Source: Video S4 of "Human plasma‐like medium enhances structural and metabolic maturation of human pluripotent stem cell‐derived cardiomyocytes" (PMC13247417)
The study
The authors differentiate human pluripotent stem cells into cardiomyocytes, culture them from Day 16 to Day 30 in different basal media (human plasma-like medium, HPLM, or RPMI, each with B27 supplement), and compare gene expression, structure, calcium handling and metabolism.

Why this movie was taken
It is the representative calcium recording for the HPLM/B27 condition at Day 30; a companion movie shows RPMI/B27 with 5 mM glucose. Live cells on a Matrigel-coated plate are loaded with the fluorescent Calcium 6 probe (green, brighter when intracellular calcium rises). Single panel, widefield fluorescence, 20× objective. Scale bar 100 µm. Recordings are described as 20 s long; no clock is printed and the frame interval is not given. Three cell lines were used (H9, IMR90-4, WTC11); which one is shown is not stated.

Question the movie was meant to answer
How does intracellular calcium signal behave over time in cardiomyocytes cultured in HPLM/B27, and how does it vary across the field?

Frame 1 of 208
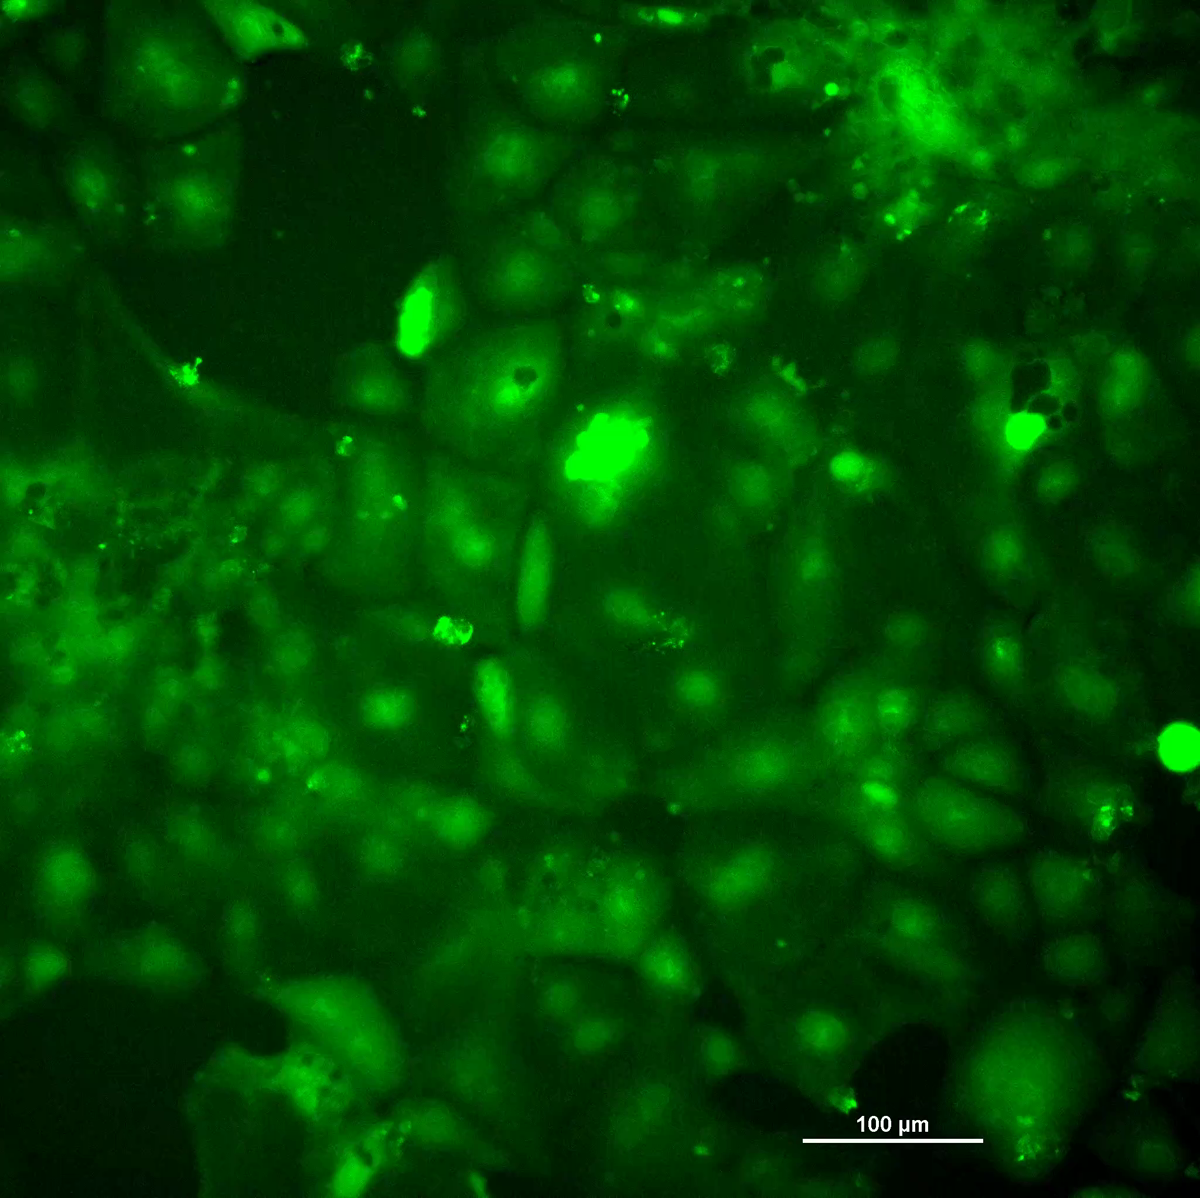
These are cardiomyocytes made from human pluripotent stem cells, spread as an uneven sheet of broad flat cells, thicker multilayered clumps and cell-free gaps. In such cells, known from other work, each action potential opens L-type calcium channels, and the entering calcium triggers ryanodine receptors to release more from the sarcoplasmic reticulum. Calcium binds troponin and the cell contracts, then SERCA and the sodium-calcium exchanger clear it. Gap junctions can pass the impulse on, so a coupled sheet should flash nearly together, while isolated or non-muscle cells need not. Calcium 6 reports this cycle, and the recording asks how regular and how widely shared it is after culture in HPLM/B27.

Most cells here hold a dim, even signal, which probably means resting, diastolic calcium, although one frame cannot exclude the tail of a transient. The brighter cell centres probably reflect the greater cell thickness around the nucleus and dye in it, rather than local release. A few rounded, saturated bodies are probably dying cells or debris with high calcium or trapped dye, and the clumps look brighter partly because stacked cells add their out-of-focus light. Only change over time will separate beating cells from these steady differences.

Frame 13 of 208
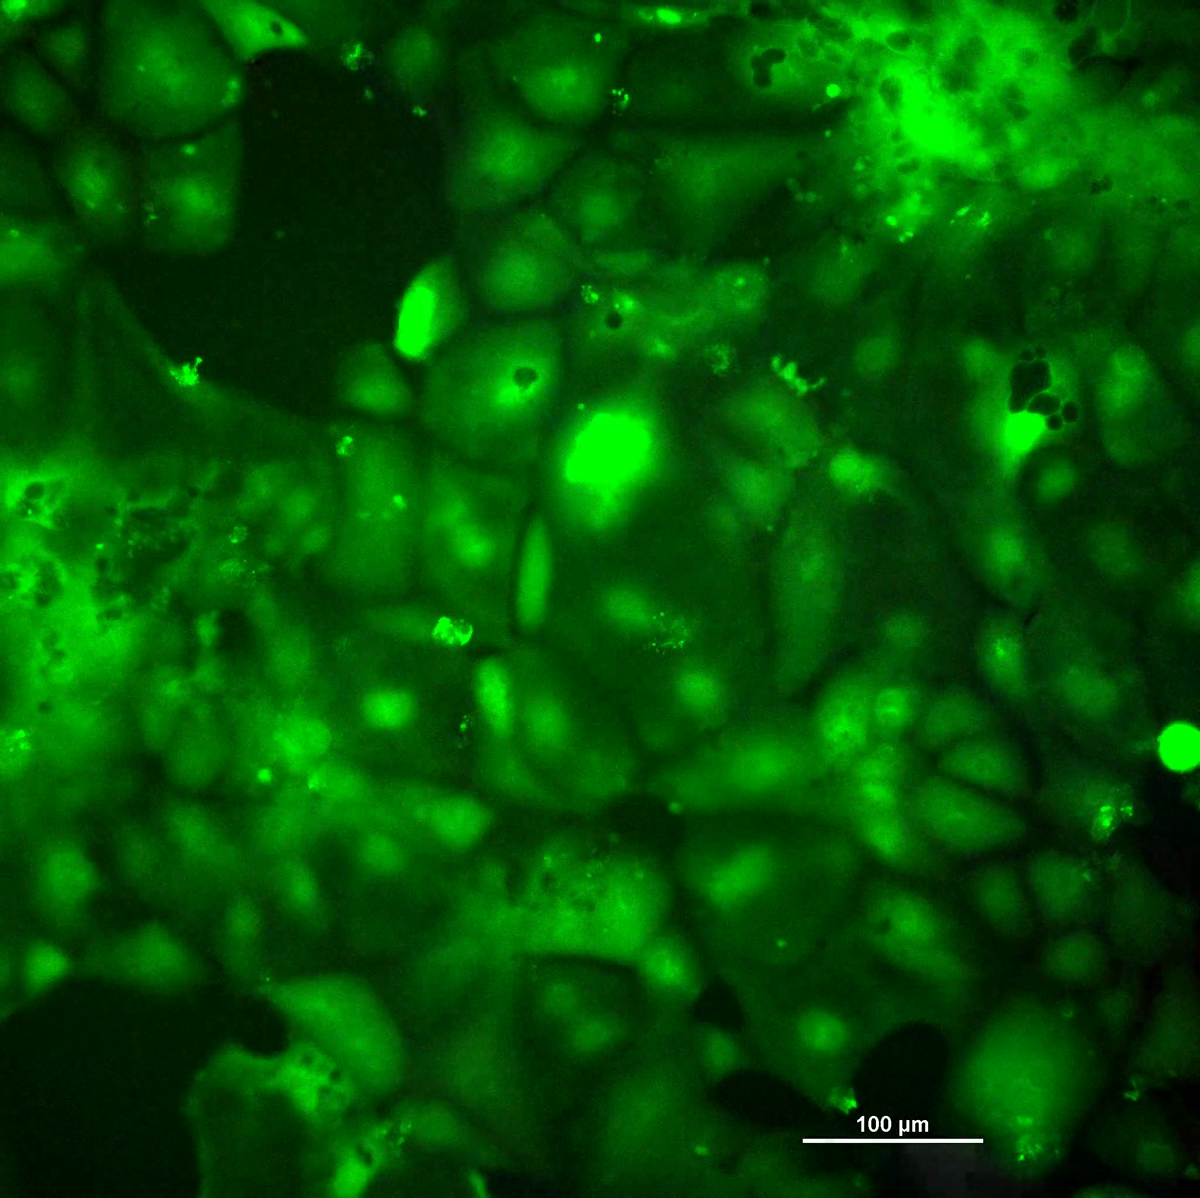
The sheet fires a shared calcium transient. The signal stays low through frame 7, then at frame 8 the left-hand and upper-right clumps and many flat cells between them brighten together; it peaks around frames 10–11 and has lost about a third of its rise by 13. The cell-free gap does not brighten, so this is not a lamp change. A fast upstroke with slower decay fits L-type entry triggering ryanodine-receptor release, followed by SERCA and exchanger clearance. Onset within one frame across distant regions suggests electrical coupling, since calcium diffusion would be too slow, but any wavefront is unresolved here.

The clumps gain most, partly because stacked cells sum their light, whereas some flat cells barely change. The sphere at the sheet's edge is saturated, so it could not show a transient even if it had one. The bright masses in the sheet's centre and beside the vacuolated cell broaden in step with the beat, so they may hold or adjoin beating cells rather than being only dying bodies. Small displacements around the vacuoles probably reflect contraction.

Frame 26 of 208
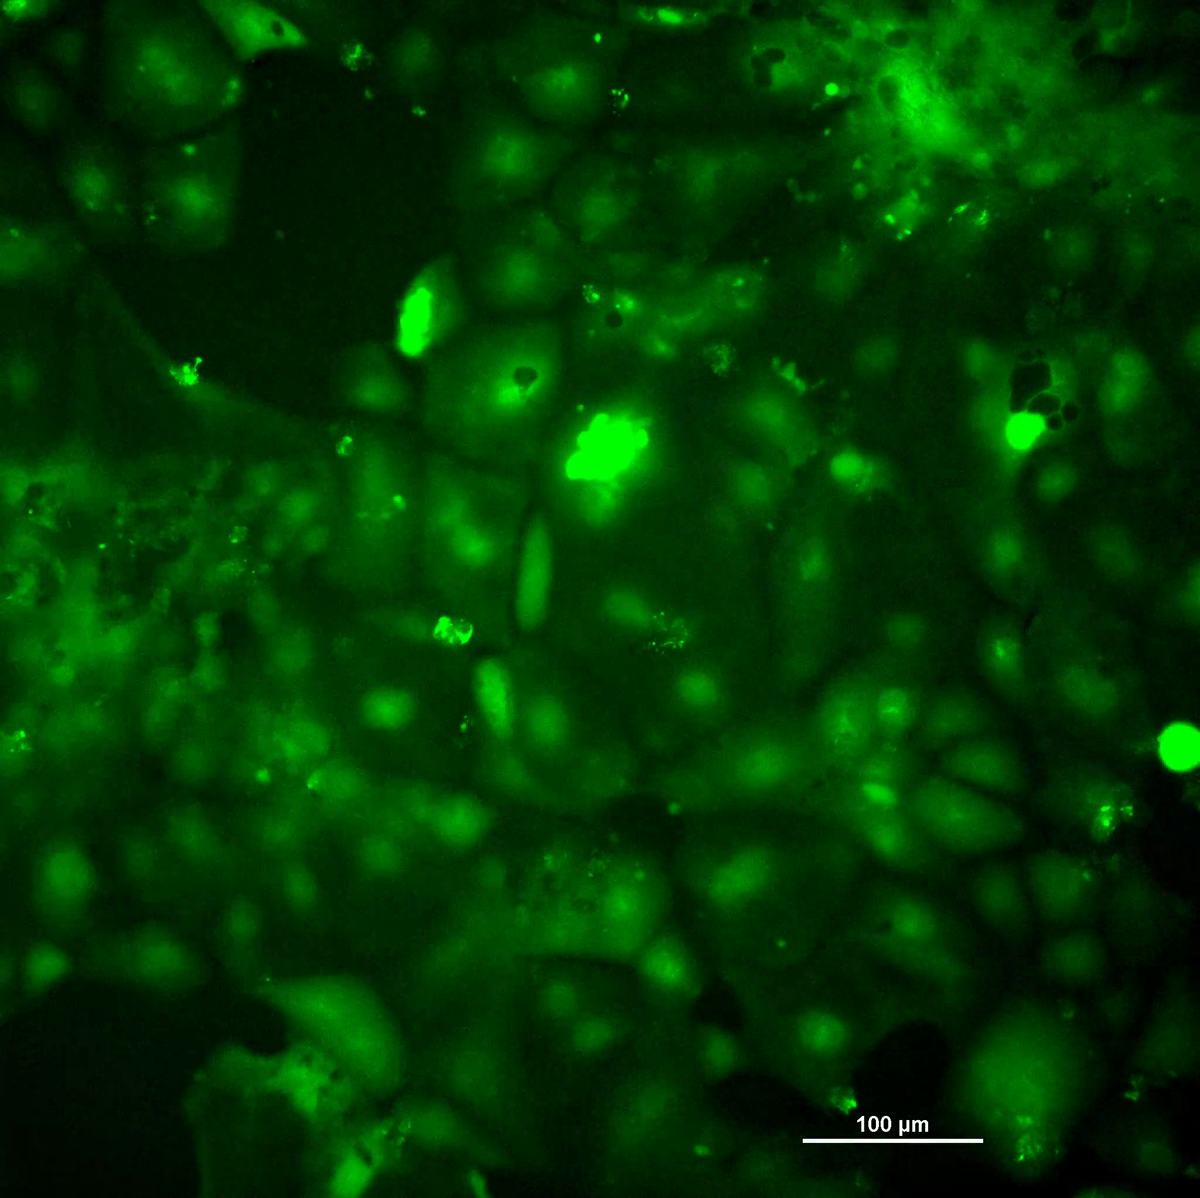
The cardiomyocytes are now clearing the calcium released by the beat, and the whole coupled region relaxes together. The fall is steepest up to about frame 17, slows by frame 19 and is nearly flat from frame 22 to 26, with no second rise. If the 208 frames span the stated 20 s, most recovery takes under a second. This slowing fits SERCA refilling the sarcoplasmic reticulum and the exchanger exporting calcium, both losing pace as cytosolic calcium drops, with dye unbinding possibly adding to the tail.

The left-hand and upper-right clumps lose most signal, and flat cells darken across their cytoplasm while their centres stay visible, as before the beat. The slender cell beside the central mass falls little more than the haze around it, so it is probably uncoupled or not muscle. The saturated edge sphere cannot be judged.

The central mass now resolves into rounded lobes, so its earlier broadening may be light from beating neighbours around saturated, possibly dying bodies.

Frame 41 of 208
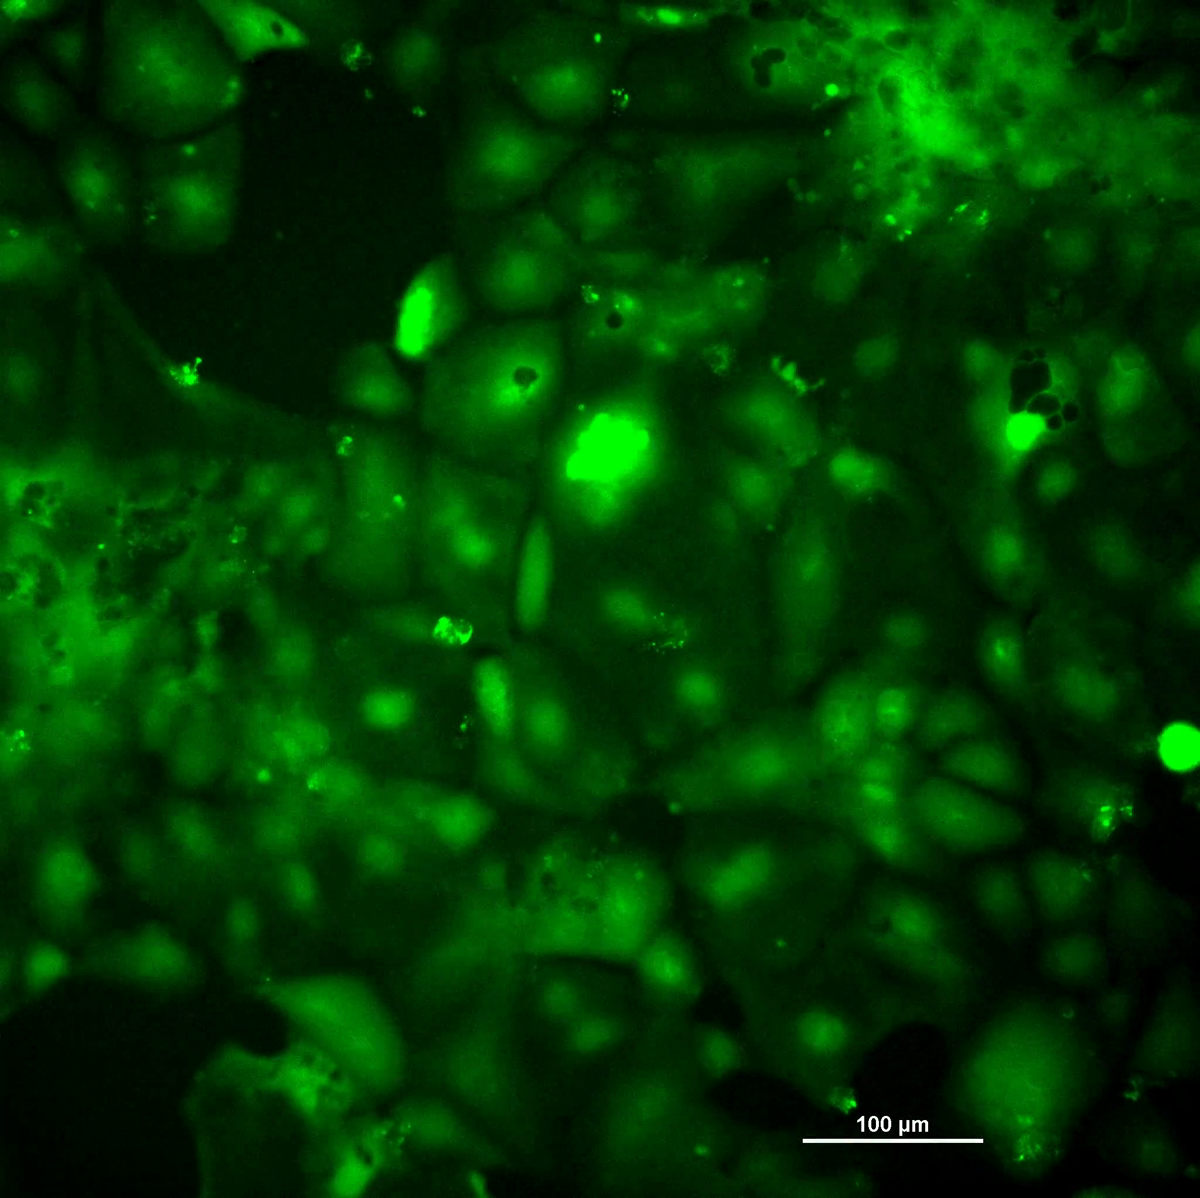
The sheet fires a second shared transient, so the first was part of repeated beating. Calcium stays near diastolic level through frame 32, rises across both clumps and the intervening flat cells at 33, peaks at about 36, and is falling by 39. At 41 the same cells remain above their resting level, still clearing calcium.

Upstroke to upstroke takes 25 frames, roughly 2.4 s if 208 frames span 20 s. One interval cannot establish regularity, but calcium settles near baseline between beats, leaving time for the sarcoplasmic reticulum to refill. If the cells are unpaced, a spontaneously depolarizing group probably sets this interval; its location is unresolved.

The same regions participate again, including flat cells beyond the upper gap, supporting stable electrical coupling. The slender cell again brightens hardly more than the haze beside it. The central lobes merge and broaden again, consistent with added light from beating neighbours, though local saturation hides their own calcium.

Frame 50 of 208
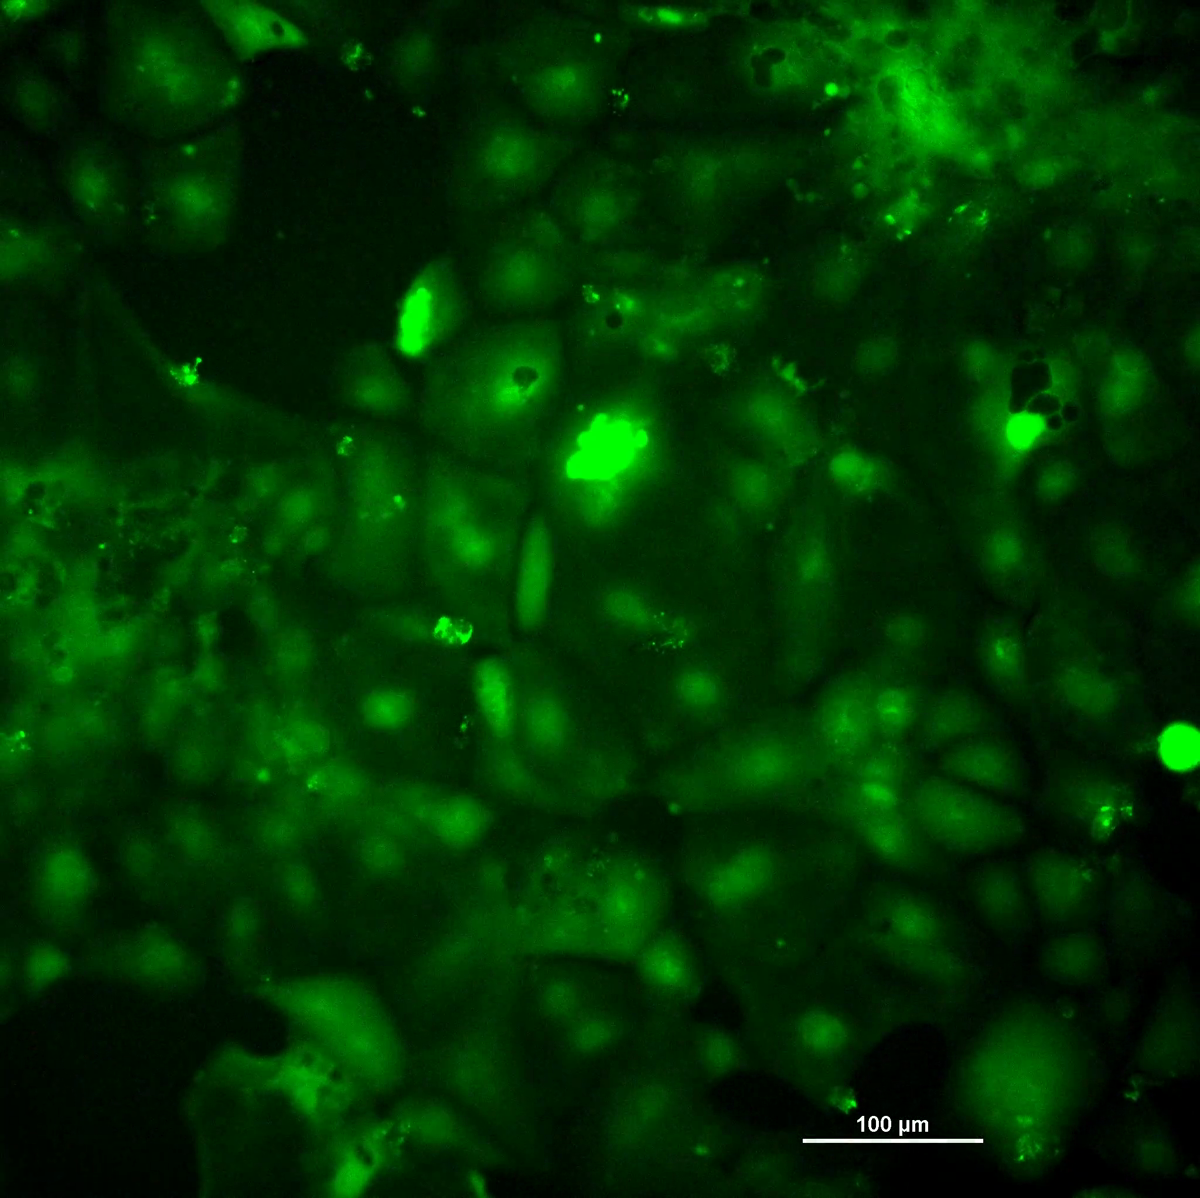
The coupled cardiomyocytes finish clearing the second beat's calcium and return towards diastole. Signal in both clumps and in the flat cells around the upper gap drops most by about frame 45, then changes little from 47 to 50. This repeats the first beat's fast-then-slow recovery, so removal, probably by SERCA and the exchanger, works similarly on consecutive beats. No cell group visibly fires again during the decline, which gives no sign here of an early extra release, though small local events could be lost in the widefield haze.

Small bright and dark details within the left-hand clump become clearer as its diffuse signal falls. This probably reflects less out-of-focus calcium light, with some mechanical relaxation, since the clump's cavities also move back about half a micrometre. The central mass again separates into lobes, repeating its behaviour after the first beat and supporting neighbour light as the cause of its broadening. The slender cell stays steady relative to its surroundings through a second full cycle, strengthening the view that it does not share the beat.

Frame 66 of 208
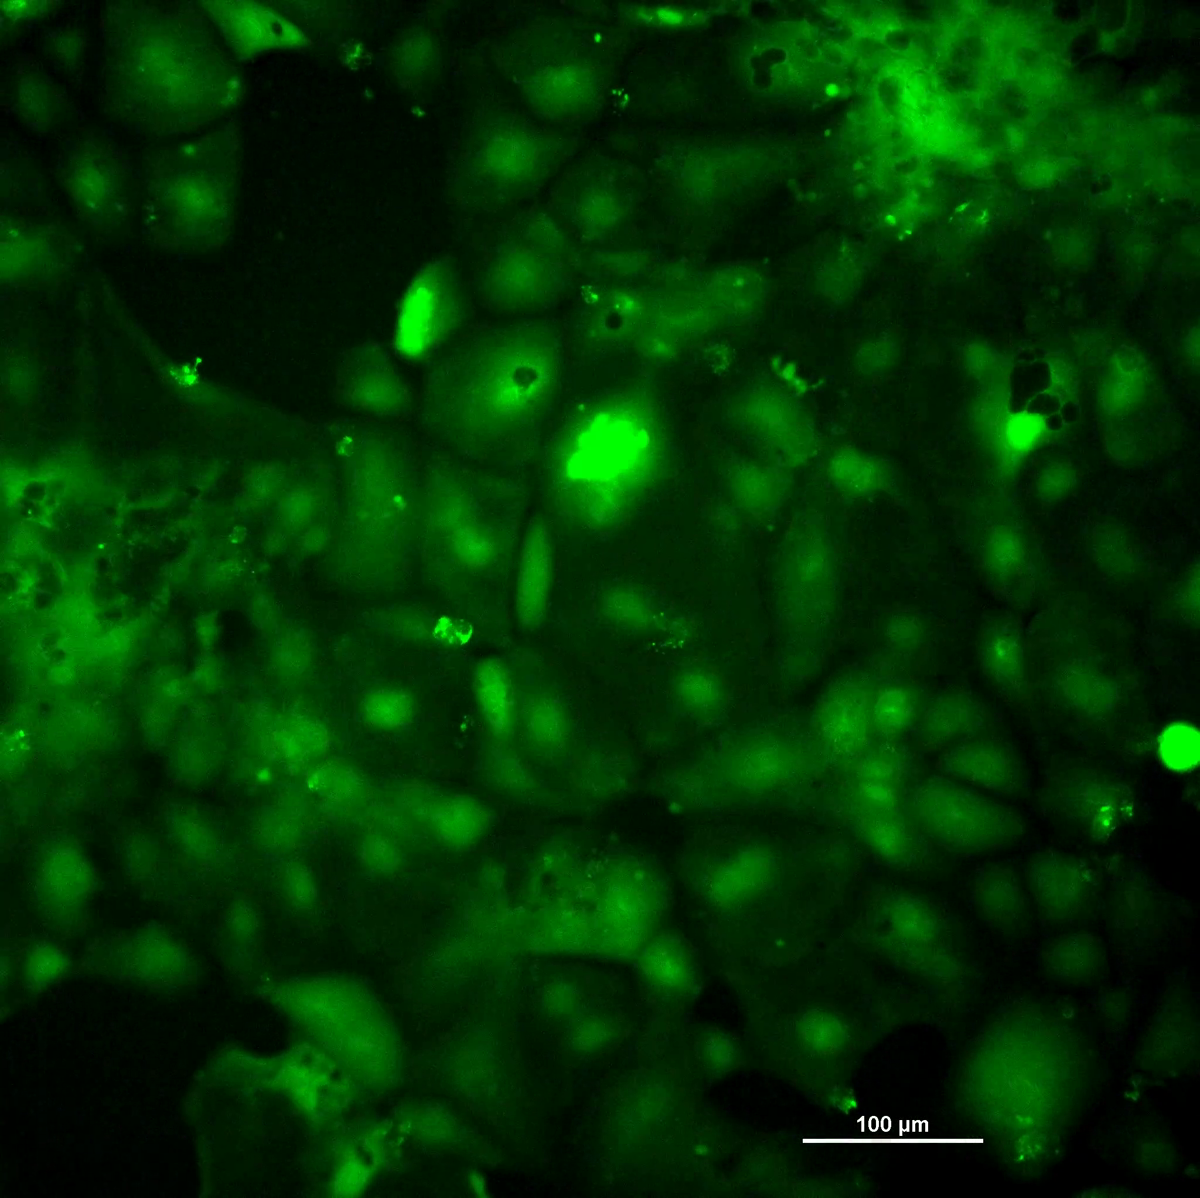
The cardiomyocytes fire a third shared calcium transient and are partway through clearing it. Calcium stays diastolic through frame 57, begins to rise at 58, peaks around 60–61, and falls through 63 and 66, with both clumps and many intervening flat cells still above rest. The upstroke again comes 25 frames after the last. Two similar intervals support a steady rhythm, near 25 beats per minute if 208 frames span 20 s, as expected from a stable pacemaker source, or from pacing if it was used.

Frame 58 catches excitation entering the field. The upper-right clump is about half risen and flat cells along the upper edge are a third to half risen, while the left-hand clump and the long flat cell beside the central mass have not begun. By 59 all of them are bright. The impulse therefore probably comes from the upper side, strongest to the upper right, and crosses the field within about one frame.

Tissue around the vacuoles narrows them as calcium rises. The cavities in the left-hand clump remain displaced at 66, when that clump has already lost more than half its calcium rise, probably because contraction outlasts the calcium peak.

